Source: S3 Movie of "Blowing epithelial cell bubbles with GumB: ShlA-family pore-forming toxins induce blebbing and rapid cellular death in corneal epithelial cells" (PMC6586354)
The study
The authors put Serratia marcescens, a bacterium that causes contact lens-associated corneal infection, together with human corneal epithelial cells, film or image the cells, and use bacterial mutants to ask which genes matter for what happens to the cells.

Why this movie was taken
It is one of three live recordings of the human corneal epithelial line HCLE; the other two show mock conditions and wild-type strain K904. Here the cells are exposed to a ΔgumB mutant, in which the gene for GumB, an IgaA-family stress-response protein, is deleted, at 50 bacteria per cell (MOI = 50). Single panel, grey-scale transmitted light, no fluorescent marker mentioned; viewed at 400X (40X objective). The printed clock runs from 00:00 to 03:00, read as hours:minutes; 19 frames, so about 10 min apart if evenly spaced. The delay between adding bacteria and the first frame is not stated. No scale bar.

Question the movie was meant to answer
Do the shape and surface of the corneal cells change during three hours with the mutant bacteria, and if so how, when and in which cells?

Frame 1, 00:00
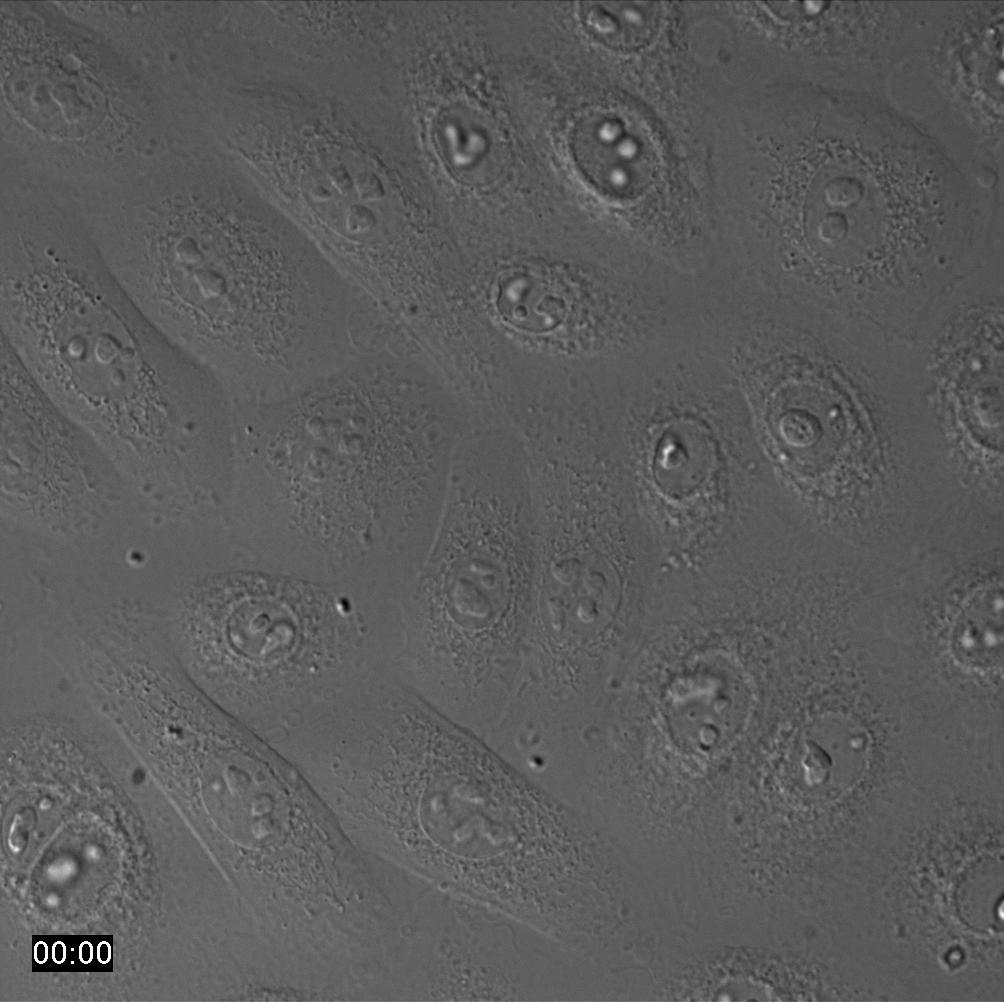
The human corneal epithelial (HCLE) cells form a flat, nearly continuous sheet, adhering to the substrate and to one another much as the epithelium does when it shields the cornea. A cell stays this thin because its actin cortex is anchored to the membrane and balances internal pressure, while its adhesions hold the edges out. A bacterial toxin that perforates the membrane or disturbs ion balance or the cortex could make the surface bleb or the cell round up. The experiment asks whether Serratia still does this without GumB. In related enteric bacteria, IgaA proteins restrain the Rcs envelope-stress system, so deleting gumB probably leaves Rcs overactive and changes motility and secreted virulence factors.

At the start of the clock the cells look intact. Their nuclei have smooth outlines and distinct nucleoli, granular organelles crowd around them, and thin, organelle-poor cytoplasm reaches out to neighbours, with no convincing surface blebs. Some cells are more compact, with nuclei in sharper relief, probably because they are thicker, so the sheet varied before any visible response. The few dark specks could be bacteria or debris; individual bacteria cannot be identified with confidence. Since the prior exposure time is unknown, this is a reference state rather than a true uninfected baseline.

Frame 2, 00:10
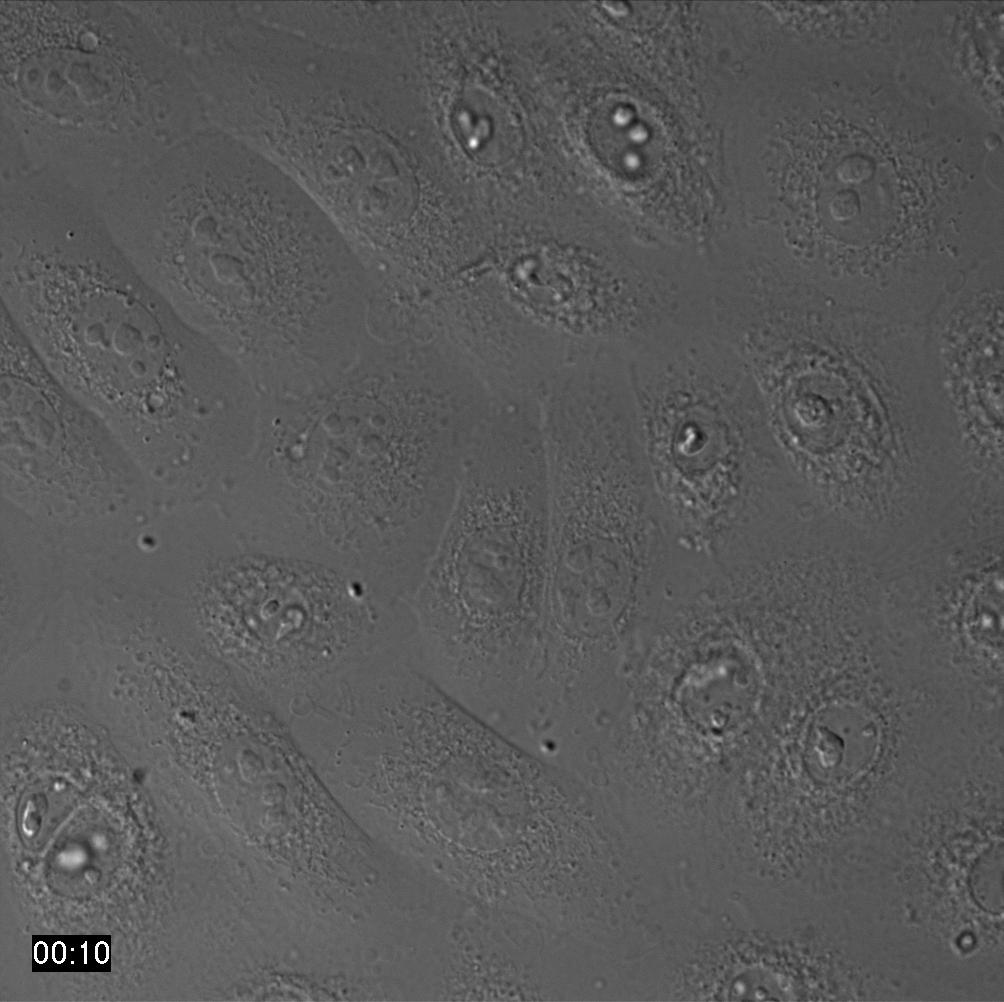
The flat HCLE cells hold their sheet together through these ten minutes: they stay spread and joined, and none rounds up or pushes out a convincing surface bleb. Their cortex and adhesions therefore still seem to be carrying the load.

The compact cells are the ones that change, inside rather than in outline. Their granules coarsen, and nuclear outlines tighten in some of them, most clearly in the smaller of the compact right-hand pair. This could be early condensation of a stressed nucleus, but a slight focus change softens many nuclei at the same time, and the nucleoli of the largest upper compact cell keep their spacing, so it is only a hint. The compact cell in the upper centre also shows a short ridge on the side facing its elongated neighbour, perhaps a membrane fold or a tail pulling on their contact.

A thin ridge now runs between the central pair, while the straight ridge along the lower-left elongated cell disappears, so folds at the margins of flat cells come and go. Clear, round vesicle-like bodies appear beside the nuclei of a few flat cells and could be endosomes or macropinosomes, which cultured epithelial cells make routinely.

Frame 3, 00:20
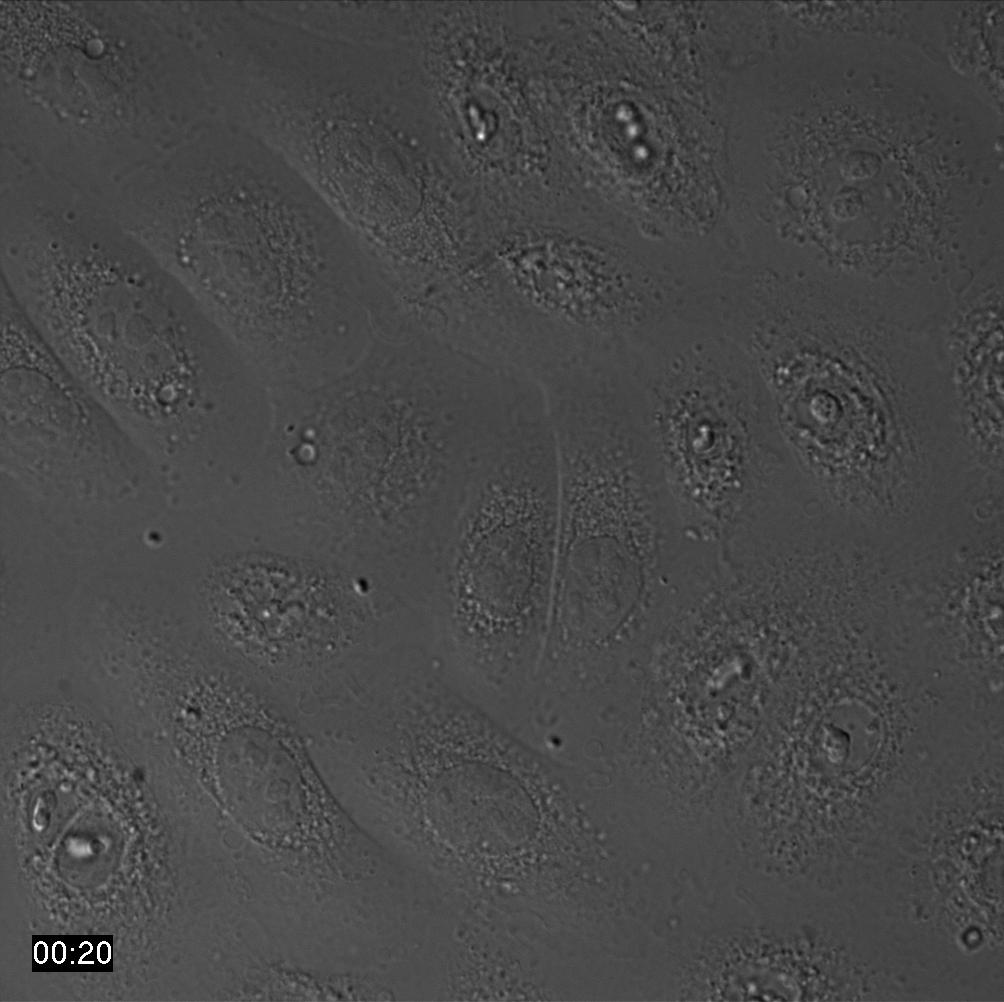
The compact HCLE cells are now visibly altered inside, while the flat cells keep their spread shape and contacts without rounding or blebbing. In several compact cells the clear nuclear outline seen ten minutes ago is lost among coarse, high-contrast granules, and the nucleoli look smaller. Nuclear shrinkage with crowding of organelles over it would do this, and so would a shift of the focal plane; both probably contribute.

In several flat cells the granular organelles sit closer around the nucleus, clearest in the elongated lower-left cell and the central pair. This could be inward transport along microtubules or slight thickening, but a higher focal plane is at least as likely there, because nucleoli fade while nuclear outlines sharpen in many cells at once.

The ridge between the central pair becomes longer and sharper, perhaps apposed or overlapping membranes under tension; no gap opens. The round vesicles beside the nuclei of flat cells on the left persist, the one beside the mid-left cell enlarges, and a new one appears in the upper-right cell, which favours real compartments such as macropinosomes filling with fluid. The compact upper cell's ridge also remains. None of this points specifically to bacterial injury.

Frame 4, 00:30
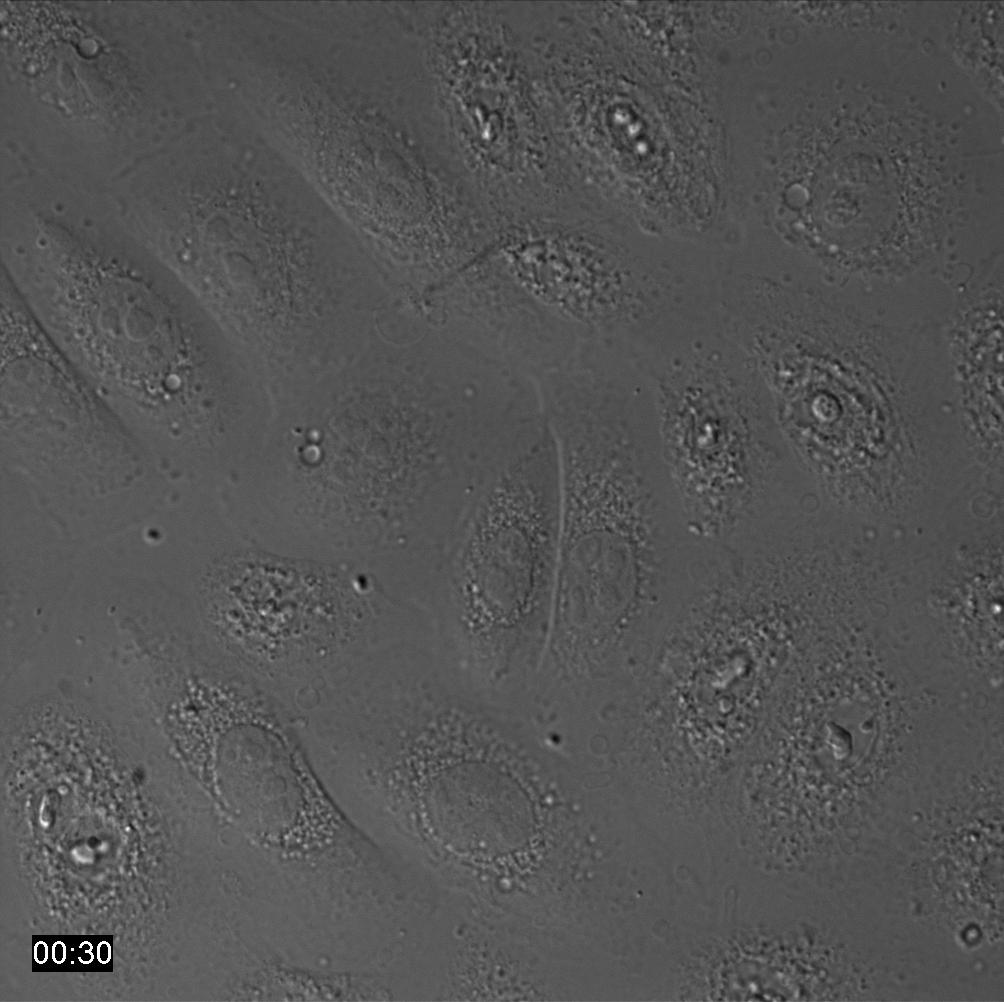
Two kinds of internal change now separate. In two neighbouring flat HCLE cells the granular organelles look coarser and have packed around the nucleus: into caps at both ends in the lower-left elongated cell, and into a tighter collar in the lower-central one. Inward transport along microtubules or slight retraction that thickens the cell body could do this, with mild organelle swelling adding coarseness. Nucleoli have come back into view in some upper-left cells while these granules stay gathered, so a single focal shift does not explain everything.

In the compact cells the nucleus itself seems to be contracting: in the large upper one, the span across its three nucleoli is now about a sixth shorter than at the start, which focus alone would not produce. Loss of water or condensation of chromatin in a failing cell is a likely cause, though a nucleus changing shape or tilting is possible.

The vesicle in the upper-right flat cell grows clearer. A faint, thin-walled round body sits at the end of the compact upper cell's tail; part of it was there from the start, so it is probably a stable membrane vesicle or old bleb rather than a new response. No new bleb or rounded cell appears, and the ridge between the central pair holds. The cause of either change cannot be assigned to bacteria from this movie.

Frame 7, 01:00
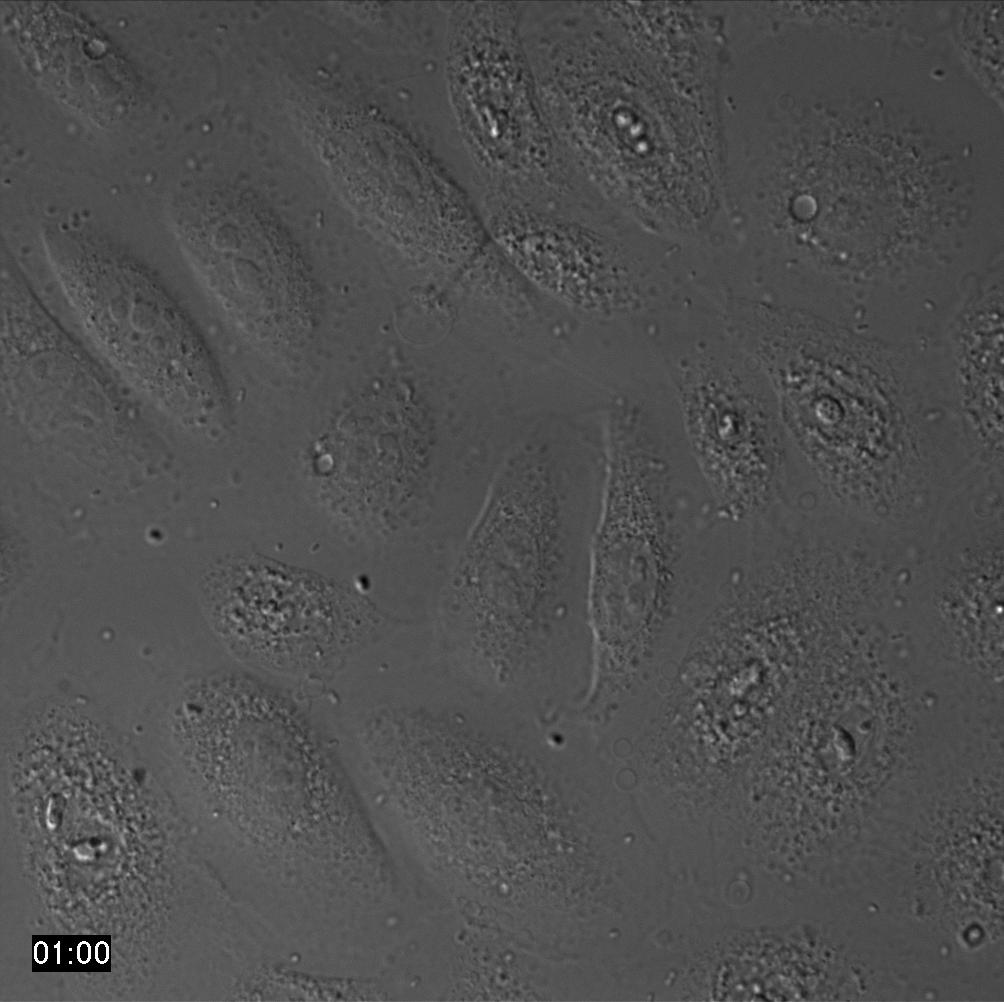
The flatter HCLE cells are drawing in and thickening. The upper-left cells become narrower spindles with sharper margins, and the two lower cells lose their perinuclear granular collars and clear nuclear outlines as their bodies grow smoother and probably taller. Because the compact cells keep their nucleolar contrast, a focal shift alone is unlikely.

In the central pair, separation builds gradually: the right cell narrows and shifts away, and the ridge bends and travels with its edge. I therefore correct my reading of a shared contact; it is more likely that cell's own raised or folded margin. Actomyosin tension outpacing adhesion could drive this, but cells in the mock recording narrow and thicken in the same way, so bacteria are not needed to explain it.

The compact cells do the opposite: they stop. From about 00:40 their granules keep almost the same pattern from one frame to the next, whereas granules in flat cells are reshuffled every ten minutes. The span across the nucleoli of the large upper cell is now about a quarter shorter than at 00:00. A shrinking nucleus in a cytoplasm without organelle movement suggests these cells are dying or dead, and in the wild-type recording granules freeze similarly after the cells bleb. Here it happens without visible blebs and while few bacteria can be seen, so the cause is open.

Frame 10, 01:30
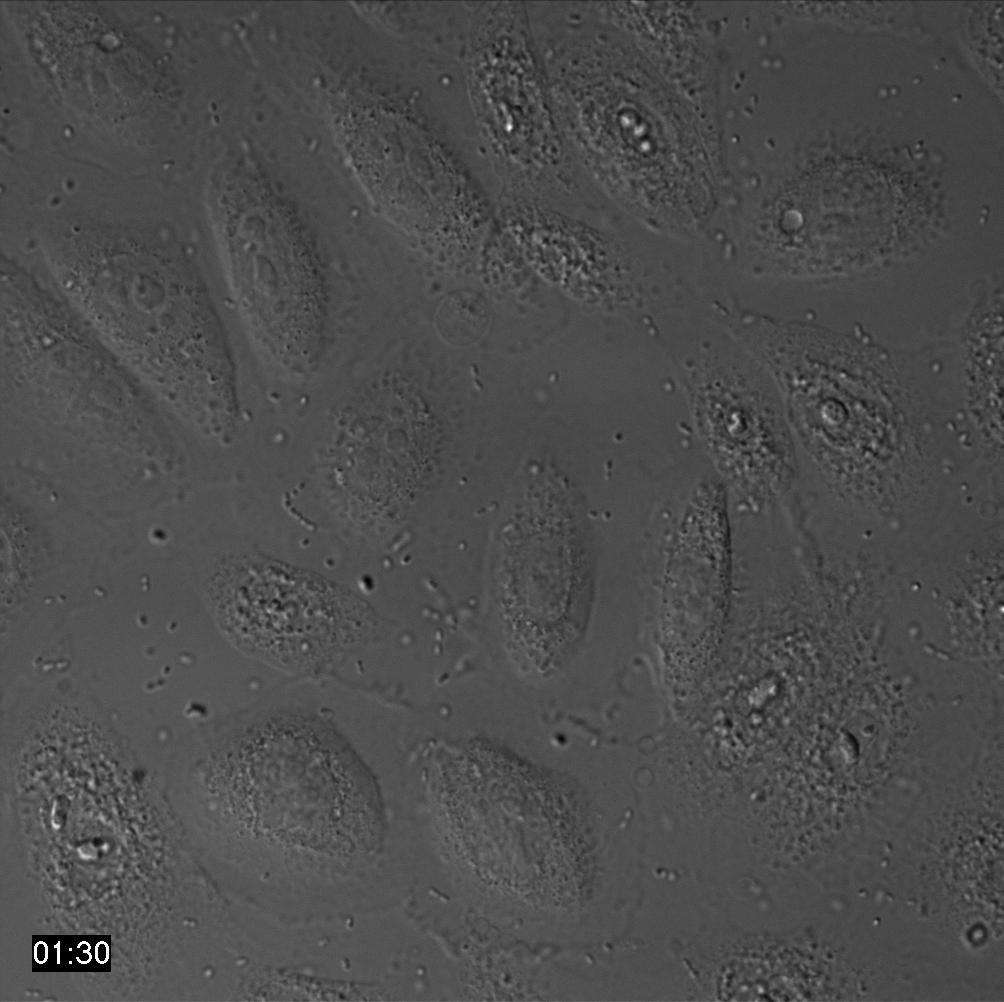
Bacteria are accumulating around the HCLE cells, while the cells mostly rearrange rather than fail. Short rods, many in pairs or short rows, multiply steadily between and over cell margins, so I can now identify bacteria, probably the ΔgumB strain. Paired rods suggest division, but the rise probably also includes settling and attachment.

The flatter cells keep reshaping. The two lower cells shorten into thicker ovals, the left one still ringed by thin cytoplasm, and the flat upper-right cell gathers into an oval with a sharper edge. The right central cell shifts bodily toward its compact neighbours as its ridge fades. That ridge was probably a trailing margin, which fits migration better than the simple retraction I stressed at 01:00. One upper-left spindle broadens again, so narrowing is reversible.

The compact granular cells stay nearly unchanged. No convincing bleb appears even where rods lie close, arguing against rapid, widespread membrane or cortex failure so far.

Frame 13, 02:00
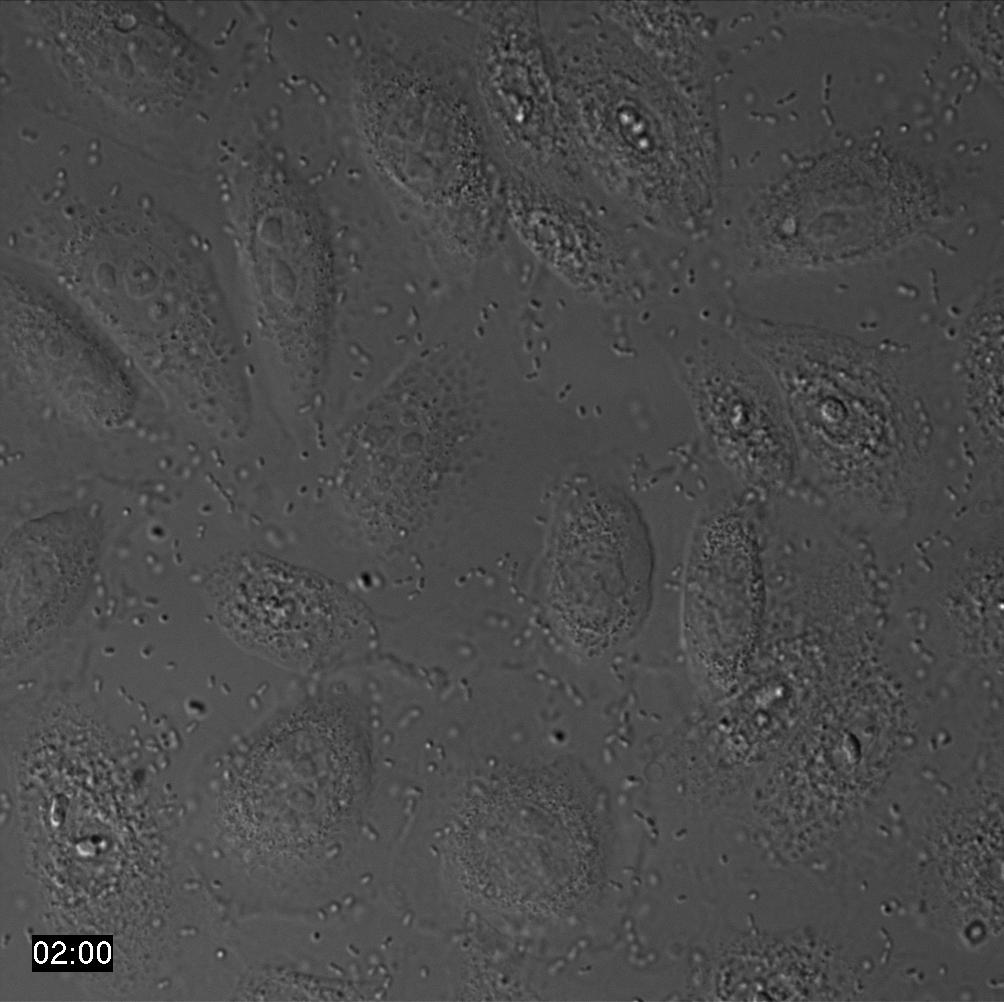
The ΔgumB bacteria keep accumulating, yet the motile HCLE cells still crawl and re-spread, so their cortex and adhesions are working under a growing load. The number of rods in the open areas roughly triples between 01:30 and 02:00, many in end-to-end pairs and short chains. This fits daughters staying near their siblings after division, but so fast a rise probably also includes settling.

The left central cell shifts toward its right neighbour and broadens, with a smooth, organelle-poor rim on that side, probably a lamella pushed out by actin. The right neighbour narrows, then widens again. A left-edge spindle shortens, while nearby flat cells keep smooth nuclei and distinct nucleoli. No convincing bleb appears, although rods are now about as dense as in the wild-type recording at 00:30, when most cells there were blebbing. In Serratia, deleting gumB strongly activates Rcs, which controls production of the cytolysin ShlA (PMC8470065); less ShlA is therefore a probable reason for this tolerance, not something seen here.

The compact granular cells keep almost the same granule pattern and nucleoli. Their stillness is not resistance: their nuclei contracted and their granules stopped during the first hour, so they are probably dead or dying. What stopped them is unknown.

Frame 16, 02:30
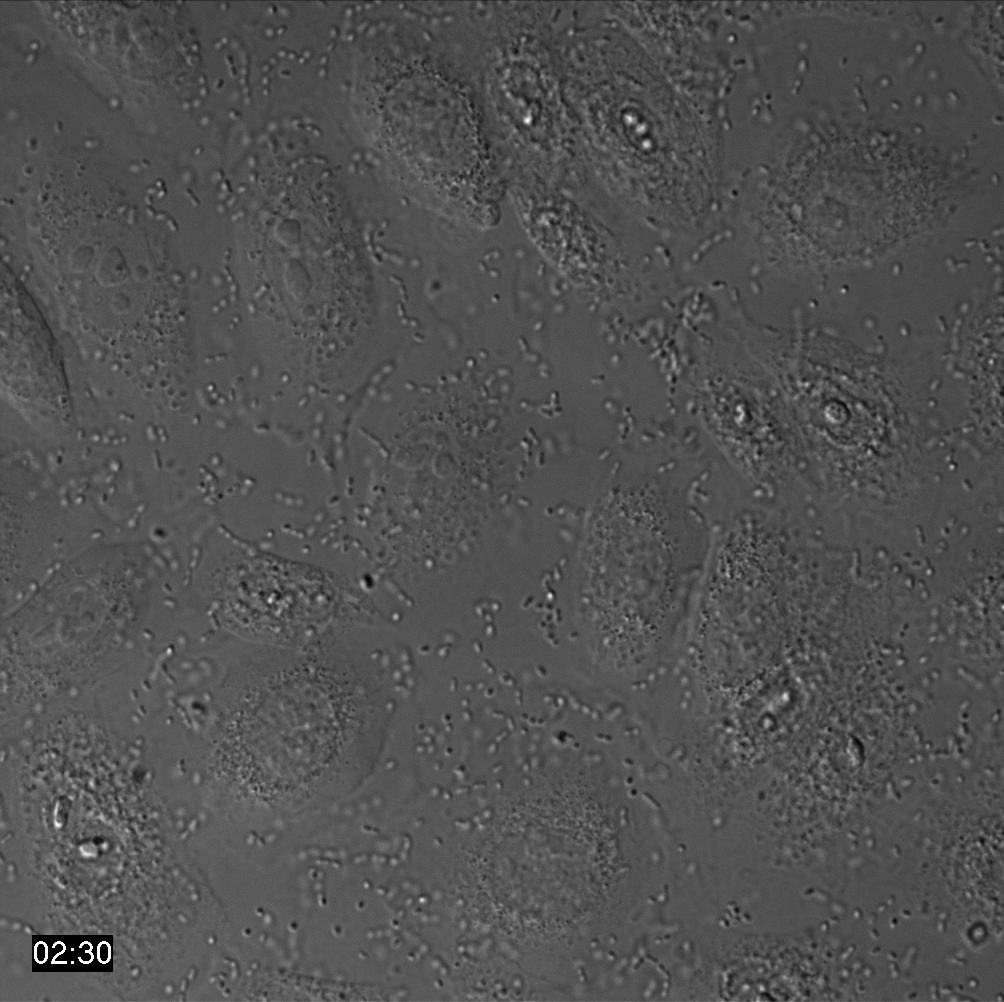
The motile HCLE cells keep re-spreading among a still-growing ΔgumB population, so their shape changes look like reversible migration rather than progressive collapse. The upper-left spindle widens into a flat oval and keeps its distinct nucleoli. Its left neighbour drifts outward, and the thick left-edge cell moves largely out of view with a sharp margin. The right cell of the central pair broadens against the compact cells, while the lower-left oval moves upward and shows a wide, organelle-poor rim, probably an actin-driven lamella. A long curved fold above the upper-left cells at 02:10 is gone by 02:20, more like a transient ruffle than a bleb.

Rods now form longer chains and small clusters, including a dense clump beside the compact right-hand pair. Division with incomplete separation probably contributes, alongside settling and adhesion. Dark, round granules stand out in the two upper-left flat cells; they could be vesicles or overlying bacteria, so they do not establish injury or invasion.

Most compact cells remain fixed, still fitting dead or dying cells. The one on the left is the exception: it narrows and its granule pattern shifts just as the lower-left oval presses up against it, so it is probably being deformed passively by a moving neighbour. I see no convincing bleb.

